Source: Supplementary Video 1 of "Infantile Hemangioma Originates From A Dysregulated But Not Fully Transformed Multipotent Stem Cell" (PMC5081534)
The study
The authors characterise CD133-selected stem cells (HemSCs) isolated from surgically removed human infantile hemangiomas, a vascular tumour of infancy, using gene expression, surface-marker screening and tumorsphere culture.

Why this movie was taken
It belongs to a live-imaging set of 13 HemSC-derived tumorspheres, filmed for about 21 h on an Applied Precision Personal DV system. Spheres were grown in suspension in non-adherent plates, then transferred to an adherent Matrigel- or fibronectin-coated surface (which coating is not stated for this movie). Single panel, greyscale transmitted light; no fluorescent marker is evident, although the methods mention Hoechst nuclear staining before live imaging. No drug treatment is mentioned. The printed clock runs from 00:00 to 19:00, read as hours:minutes to fit the stated imaging length; about 39 distinct frames suggest roughly 30 min per frame. No scale bar. The file has no descriptive caption, so which of the 13 tumorspheres this is remains unknown.

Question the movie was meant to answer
What do the tumorspheres and any cells around them do over time on an adherent surface?

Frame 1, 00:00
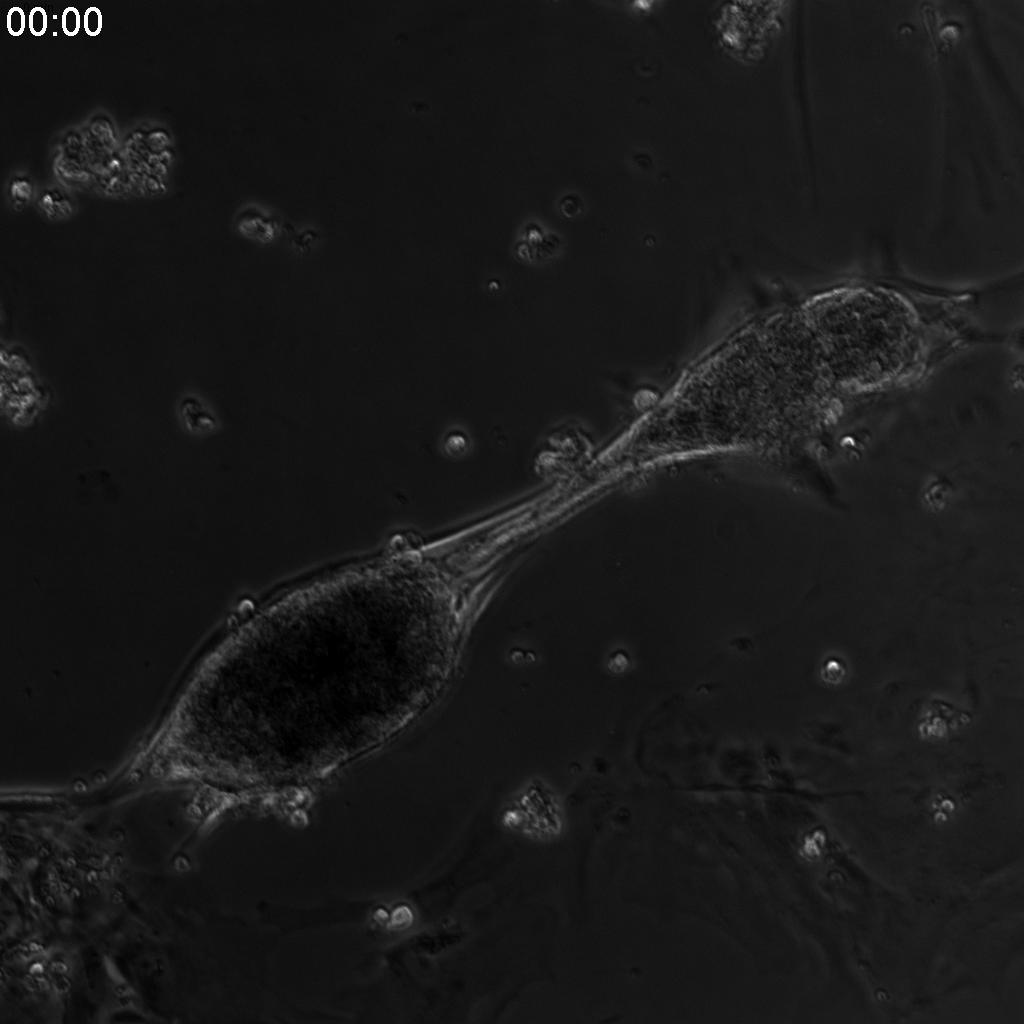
Hemangioma stem cells are CD133-selected mesenchymal-like progenitors that, in suspension, cohere into multicellular tumorspheres held together by cell-cell adhesion and whatever matrix they secrete. On Matrigel or fibronectin, integrins offer a competing grip: in other spheroids on fibronectin, cells attach and disperse more on stiffer surfaces, and actomyosin contractility helps that dispersal (PMC5940803), so contraction need not only pull an aggregate together. The movie asks how these forces play out, and whether spheres stay put, disperse, move or merge.

Here the system is already well past first contact. Two cell masses are joined by a cable of elongated, parallel cells or processes that fans into the flank of each. The larger mass is so thick that its core blocks the light; the smaller is thinner, with a rounded lobe at its far end. Both taper into the cable, and the larger also tapers into a strand at its opposite pole, as expected if the chain is under tension between anchor points. That is an inference from shape; recoil or shortening would test it. The bridge could have formed by outgrowths meeting, or by one aggregate being drawn apart.

Faint, flattened cells, out of focus, lie on the substrate nearby, probably earlier emigrants. The scattered round cells and granular clumps are probably unattached or dying cells.

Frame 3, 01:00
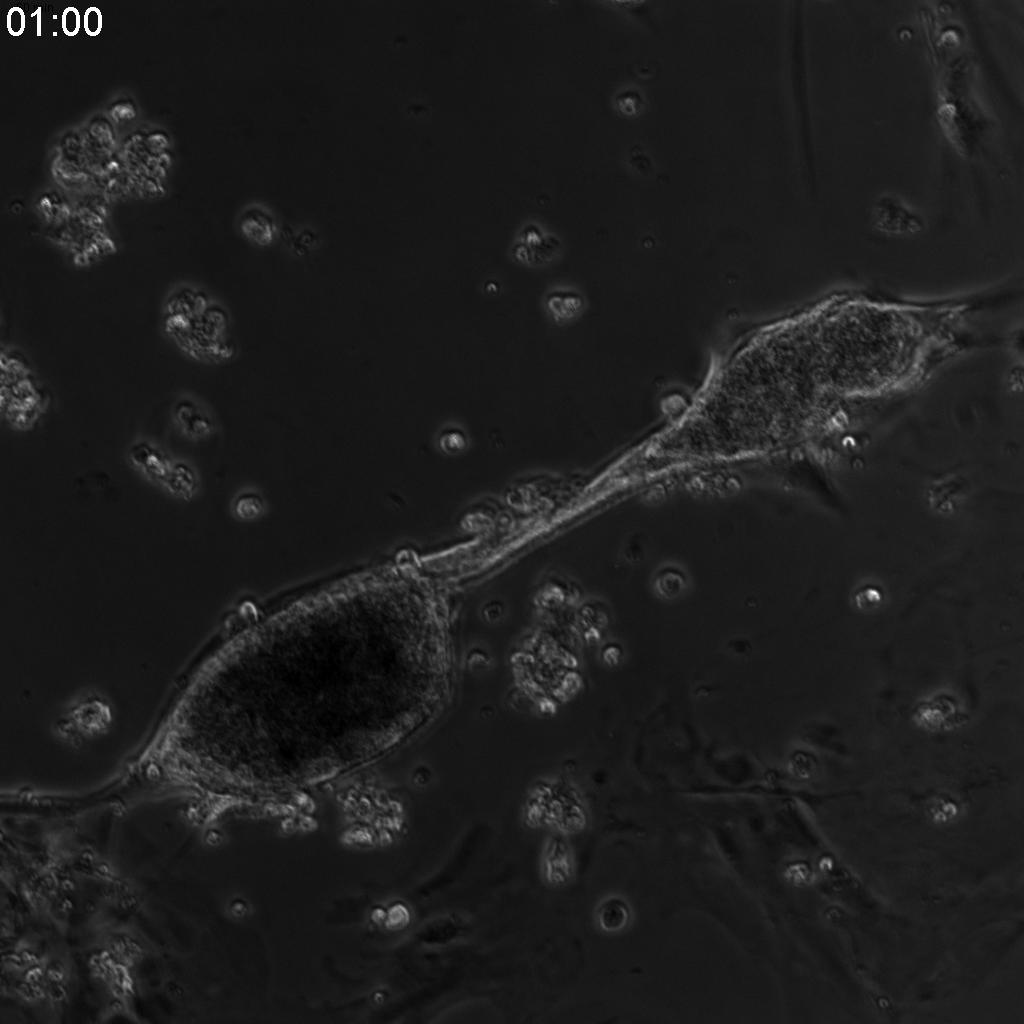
The bridge between the two tumorspheres is remodelling under load: it consolidates without pulling them together. At the larger sphere, the lower strands of the fan leave the flank within the first half hour, and the flank becomes blunter while the remaining cells form a narrower, straighter cable. The strands probably either released their adhesions or zipped into the main bundle by cell-cell adhesion, and actomyosin tension would keep it taut. This supports tension but doesn't prove it, because nothing recoils and the larger sphere barely moves.

The smaller sphere changes shape more. Its tapered end draws back from the bridge and its upper margin is pulled into a point, suggesting contraction against local anchors. Its rounded lobe also looks less distinct, but illumination and focus are still settling, so that alone says little. Meanwhile, a clump of rounded cells spreads along the cable toward the larger sphere, either carried by moving bridge cells or sliding passively. The new loose clumps probably settled from suspension; their arrival alone does not show shedding by the spheres.

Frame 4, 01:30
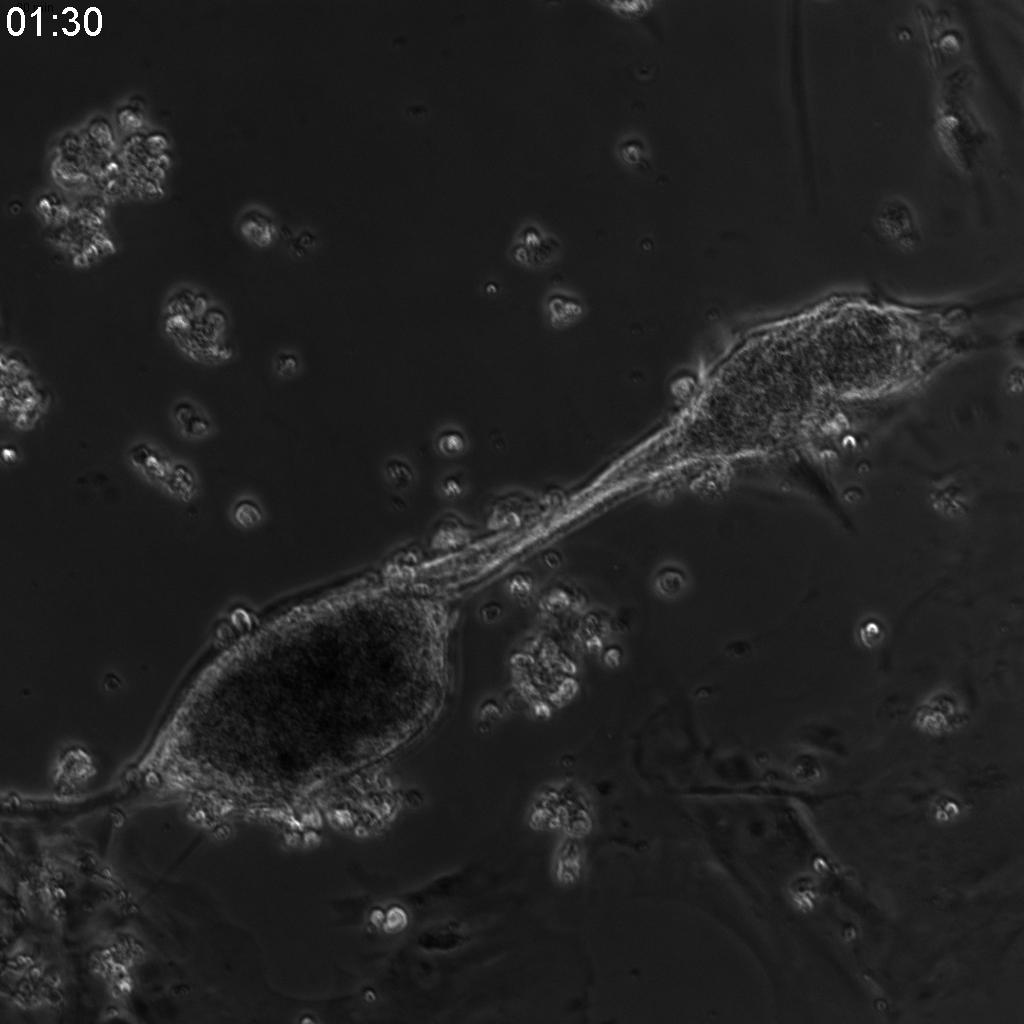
The larger tumorsphere is gathering loose cells onto its underside while the cable holds its position. A granular clump that lay just off the lower flank at 01:00 now touches it and joins the rounded cells already there. The sphere's body settles slightly toward the clump, by about 2% of its length, but the clump covers most of the gap. Sphere-surface cells may have caught and reeled it in with adhesive protrusions. Passive drift is also possible, because several other loose cells moved while the larger clumps nearby barely shifted. Contact is not yet incorporation; that would need the clump to flatten into the rim. Farther along this flank, where a short forked extension lay, a thin straight process still runs down to the substrate, probably a side anchor.

The rounded cells on the cable have spread further and now reach its junction with the larger sphere. The smaller sphere's thick body withdraws slightly more from the bridge, leaving a longer fibrous stretch, and the small point on its upper margin shortens. This fits continued contraction toward its far anchors or a partial release near the bridge, rather than the spheres being drawn together.

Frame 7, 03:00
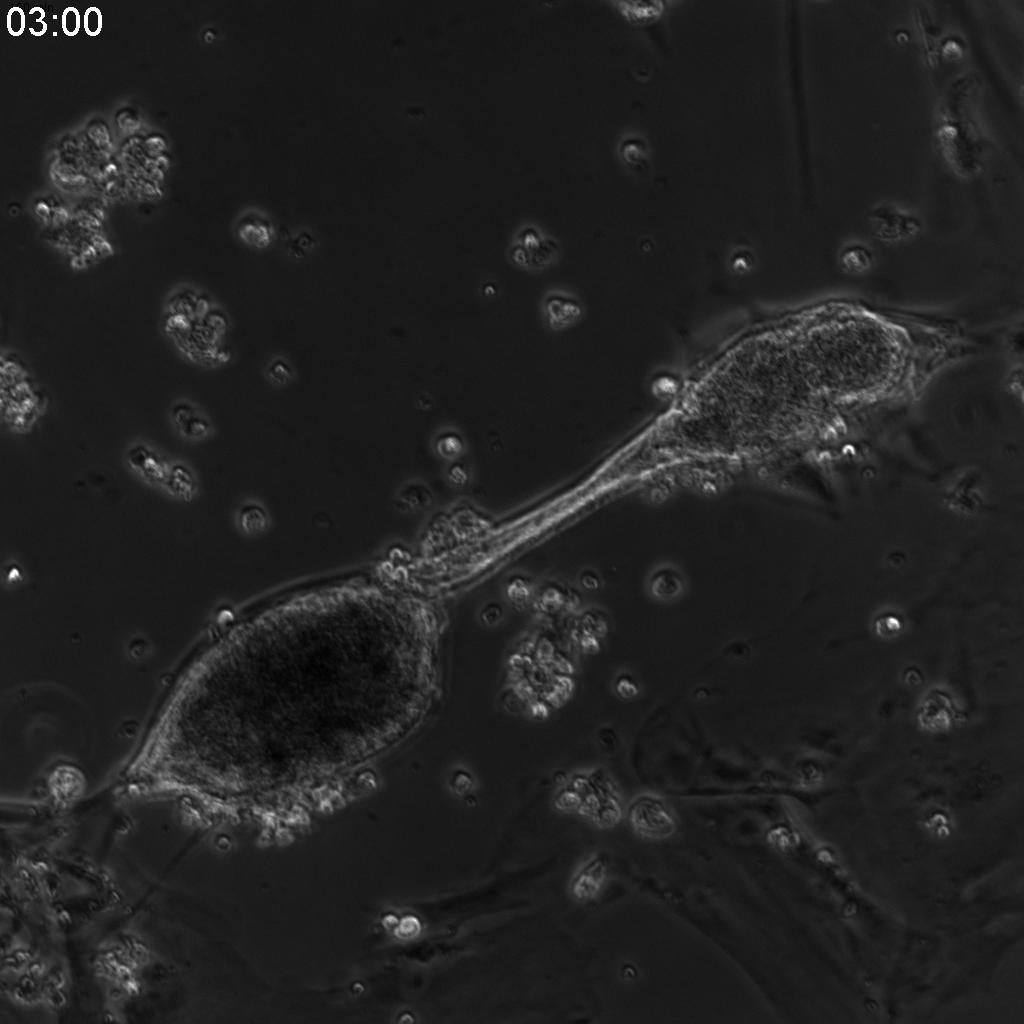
The smaller tumorsphere is rounding up, and the balance of pull along the chain appears to have shifted toward the larger sphere. Its far end draws out of its taper into a smooth lobe, leaving a thin web of processes behind, while its bridge end edges back toward the cable. This reverses the withdrawal noted at 01:30 and weakens the idea of sustained contraction toward the far anchors. Cortical actomyosin tension and cell-cell cohesion probably compact the body while those trailing attachments yield. The larger sphere also creeps away from the bridge throughout the interval, by about 2% of its length in all, so the pair moves a little in the same direction, with little net approach.

The separate cell clumps on the cable gather into one mound near the larger sphere by 02:30, suggesting mutual adhesion as well as transport. Under that sphere, the recently arrived clump compacts into a narrower band along the rim. Its cells remain rounded, so they are holding on but not visibly incorporated.

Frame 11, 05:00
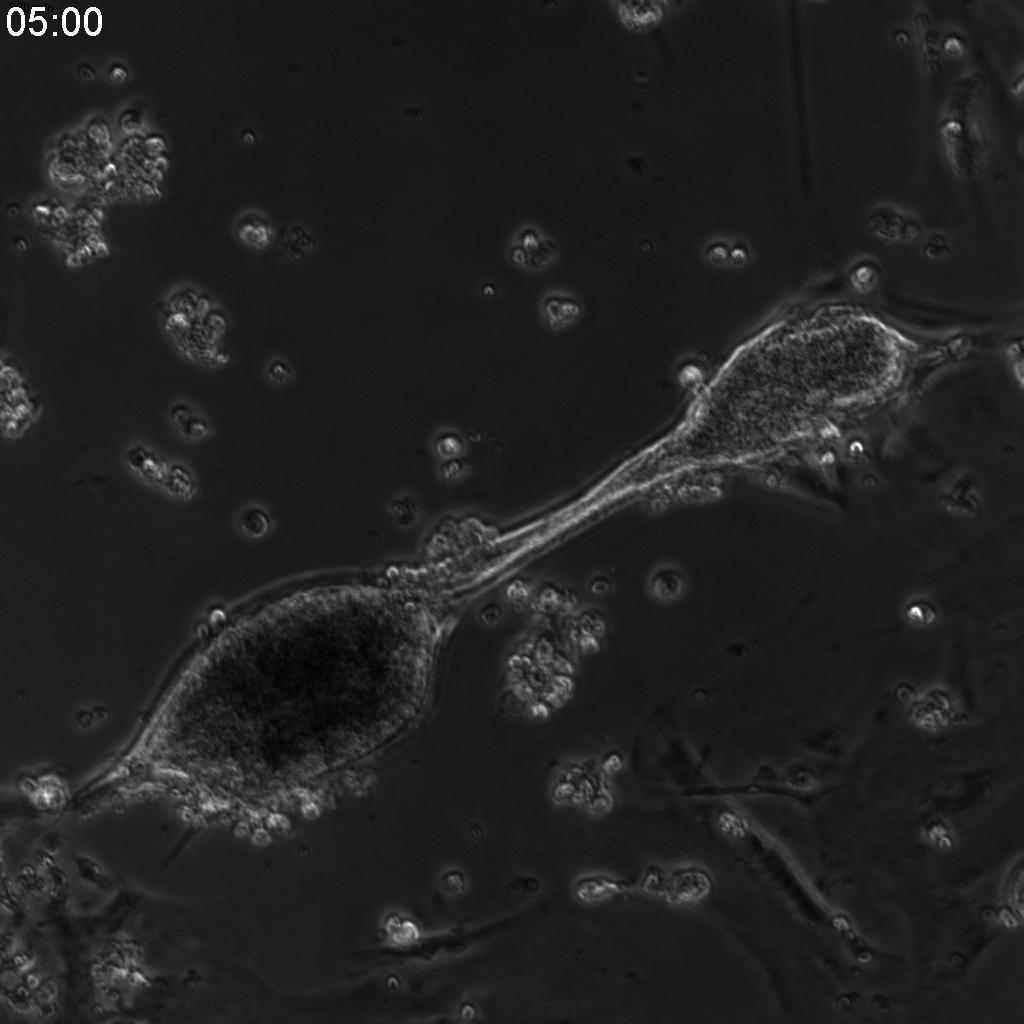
The smaller tumorsphere compacts and gives up bridge-side tissue again, so the shift toward the larger sphere described at 03:00 was temporary. Most of this happens between 03:30 and 04:00: its shoulder narrows and draws away from the bridge, carrying an attached round cell with it, while the far lobe stays almost fixed. The fibrous bridge therefore lengthens. Probably the body contracts against its far attachments, where the trailing web has gathered into narrower strands, although cells sliding out of the body into the cable could look similar.

The larger sphere responds later and less. Its outer pole draws into a longer strand by 05:00, as expected if anchors there take up load, yet its body barely moves. At its bridge end, a short strand begins to reappear along the lower flank by 05:00, where the fan was lost in the first half hour, so that side is starting to grip the cable again. The cell mound holds its place on the cable, while the small cells beside it lie flatter along the junction, without clear incorporation.

On the substrate, a spindle-shaped cell becomes distinct from 03:30, probably a spreading, motile emigrant, though its origin is unseen.

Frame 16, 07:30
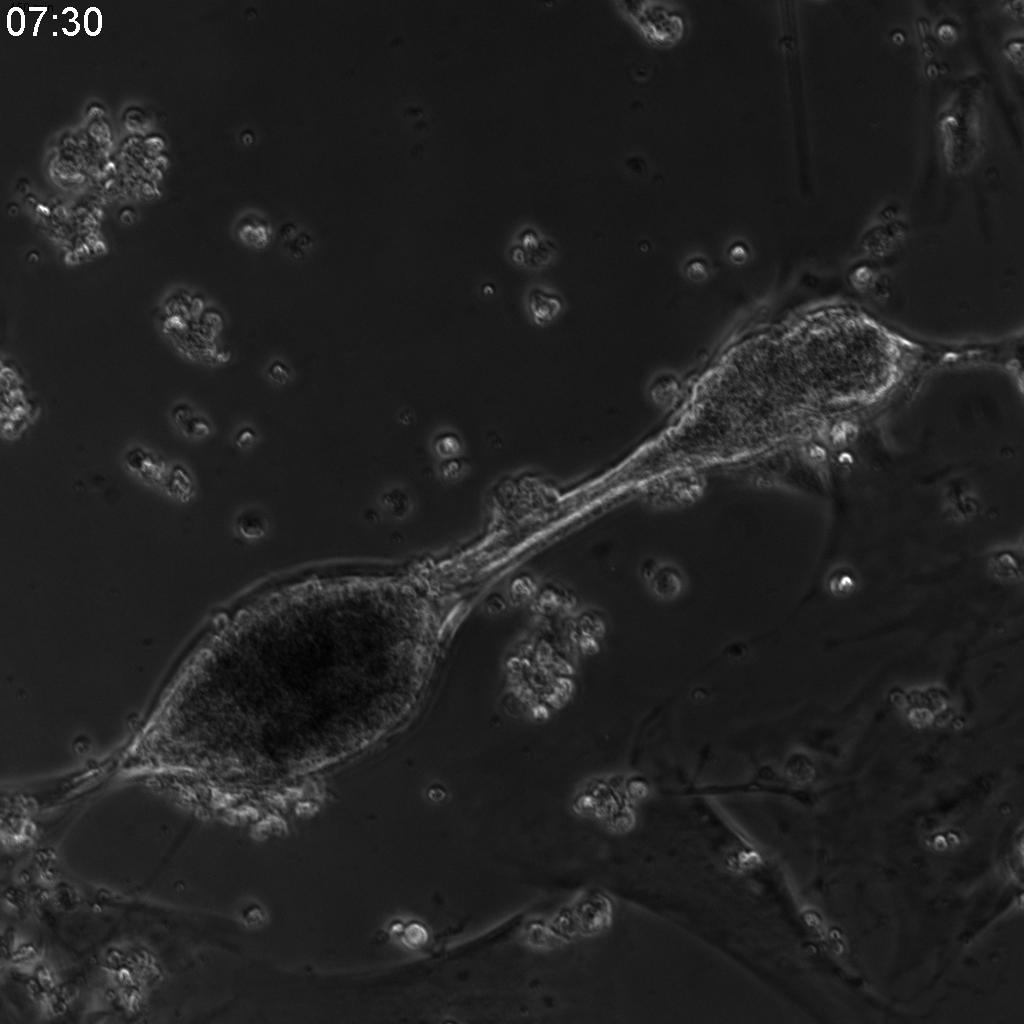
The chain is staying under load by gathering its anchors into cables at both ends, while the cell cargo it carries starts to move. At the smaller tumorsphere's far pole, the loose web draws into essentially one straight strand. At the larger sphere's outer pole, the tether broadens into a fan with a curved free edge. At the larger sphere's bridge junction, the strand that began to reappear at 05:00 thickens into a bundle joining the lower flank to the cable, so the flank tapers again. All three fit actomyosin tension between firm adhesions, and cells there probably bundle by sticking to each other. The smaller body grows slightly slimmer toward the bridge and its attached round cell shifts that way, but the spheres do not close their gap.

The mound on the cable, creeping only slightly until 07:00, then slides toward the smaller sphere within half an hour, the reverse of its earlier direction. Such a jump suggests a released attachment or a pull from bridge cells rather than steady crawling. Under the larger sphere, the clump gathers tighter but stays rounded and unincorporated.

On the substrate, a loose clump compacts and shifts onto the edge of a spread cell, which is probably hauling it.

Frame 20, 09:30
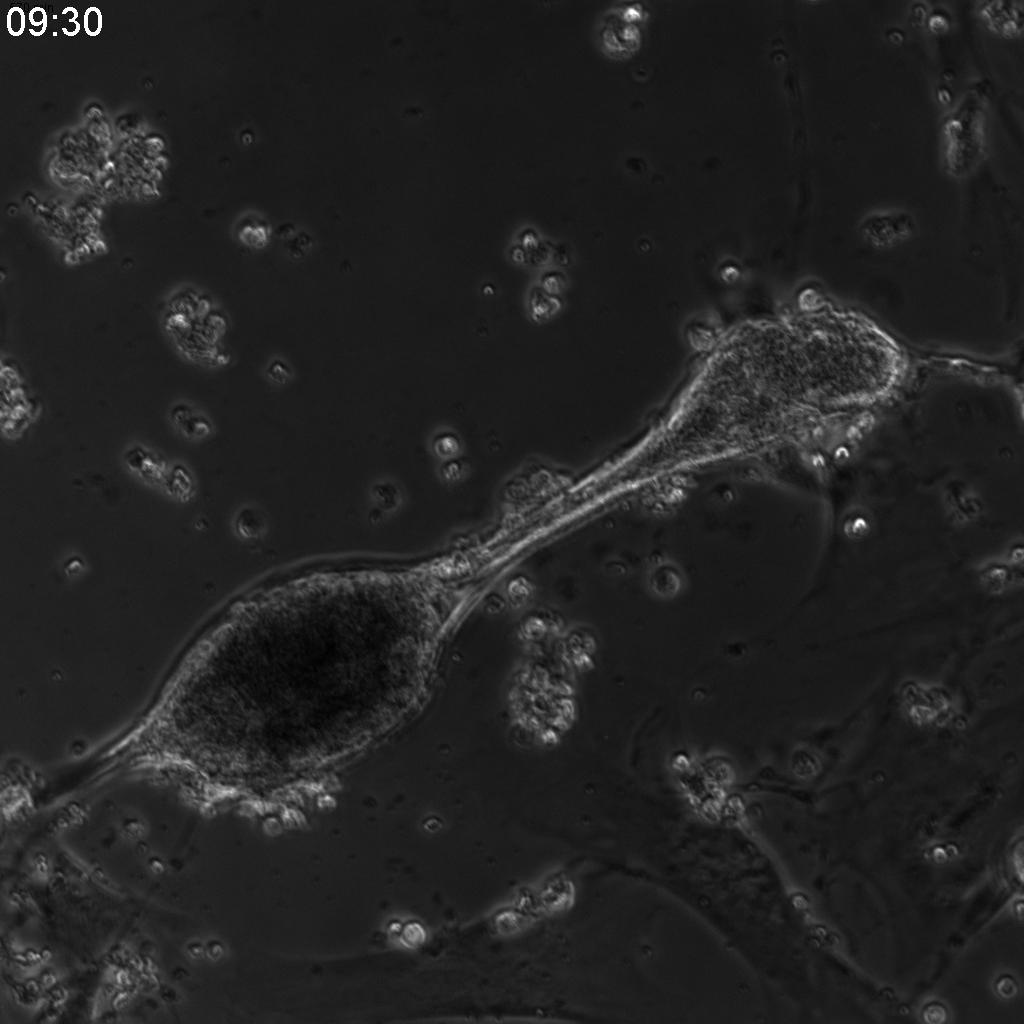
The chain keeps tightening its anchors without drawing the spheres together, while cells on the substrate haul debris and loose cells along their edges. At the larger sphere's outer pole, the curved fan narrows into a straighter cable and the sphere tapers more smoothly into it, so the broadening at 07:30 was temporary. The smaller sphere's far strand also thins. Mostly between 08:30 and 09:00, its shoulder steepens and bulges away from the bridge as strands along that flank fold in.

Along the same upper margin, a flattened patch with faint processes spreads onto the substrate by 09:30, probably a cell leaving the sphere or one arriving beneath it. The attached round cell rides toward this patch, away from the bridge, and a loose cell comes to rest nearby; either surface contraction or the spreading cell could be carrying them.

The mound flattens along the cable, probably by gaining contact with bridge cells, but incorporation is not shown.

On the substrate, two clumps converge steadily on a spread cell's edge and meet by 09:30, while a third moves the opposite way along another edge. These different directions favour traction by adherent cells over bulk fluid drift.

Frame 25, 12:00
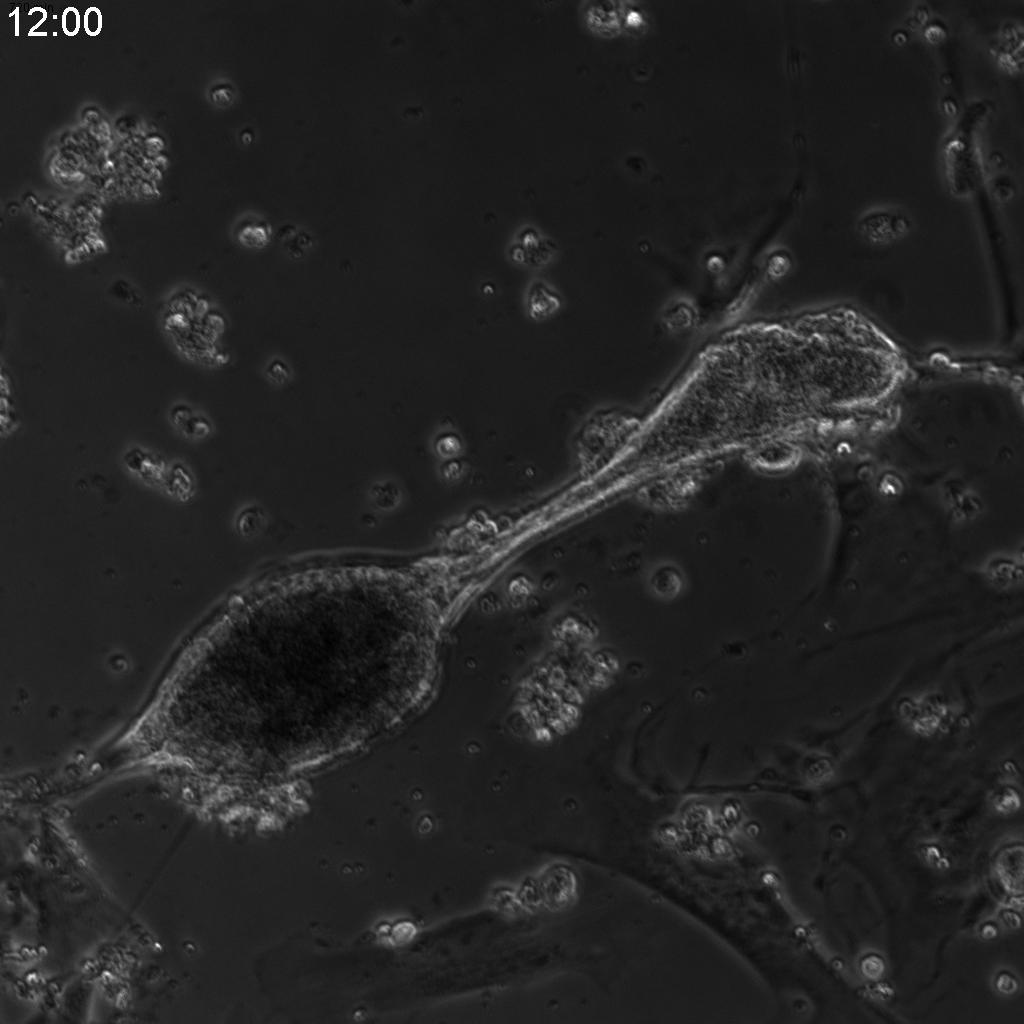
The smaller tumorsphere gains a new lateral connection to the substrate while its main bridge persists. The flattened patch at its upper margin sends fine radiating processes over the substrate by 10:30–11:00, and one of them, a longer process running away from the sphere, thickens close to the shoulder from about 11:00. A slender strip then lies along the shoulder at 11:30 and projects outward in line with that process by 12:00. A cell is probably leaving along an existing track, but a substrate cell reaching in and attaching would look similar. The two round cells on this margin shift outward as well, probably carried by the connection.

On the opposite flank, a web of spread cytoplasm withdraws by 10:30, and a sharply rounded body appears there by 12:00. It could be a cell detaching and rounding up, though its identity and any division are unproven.

The mound travels gradually to the smaller sphere's taper while a clump just across the cable stays put, favouring local hauling by particular bridge cells over bulk flow. The spheres keep their separation.

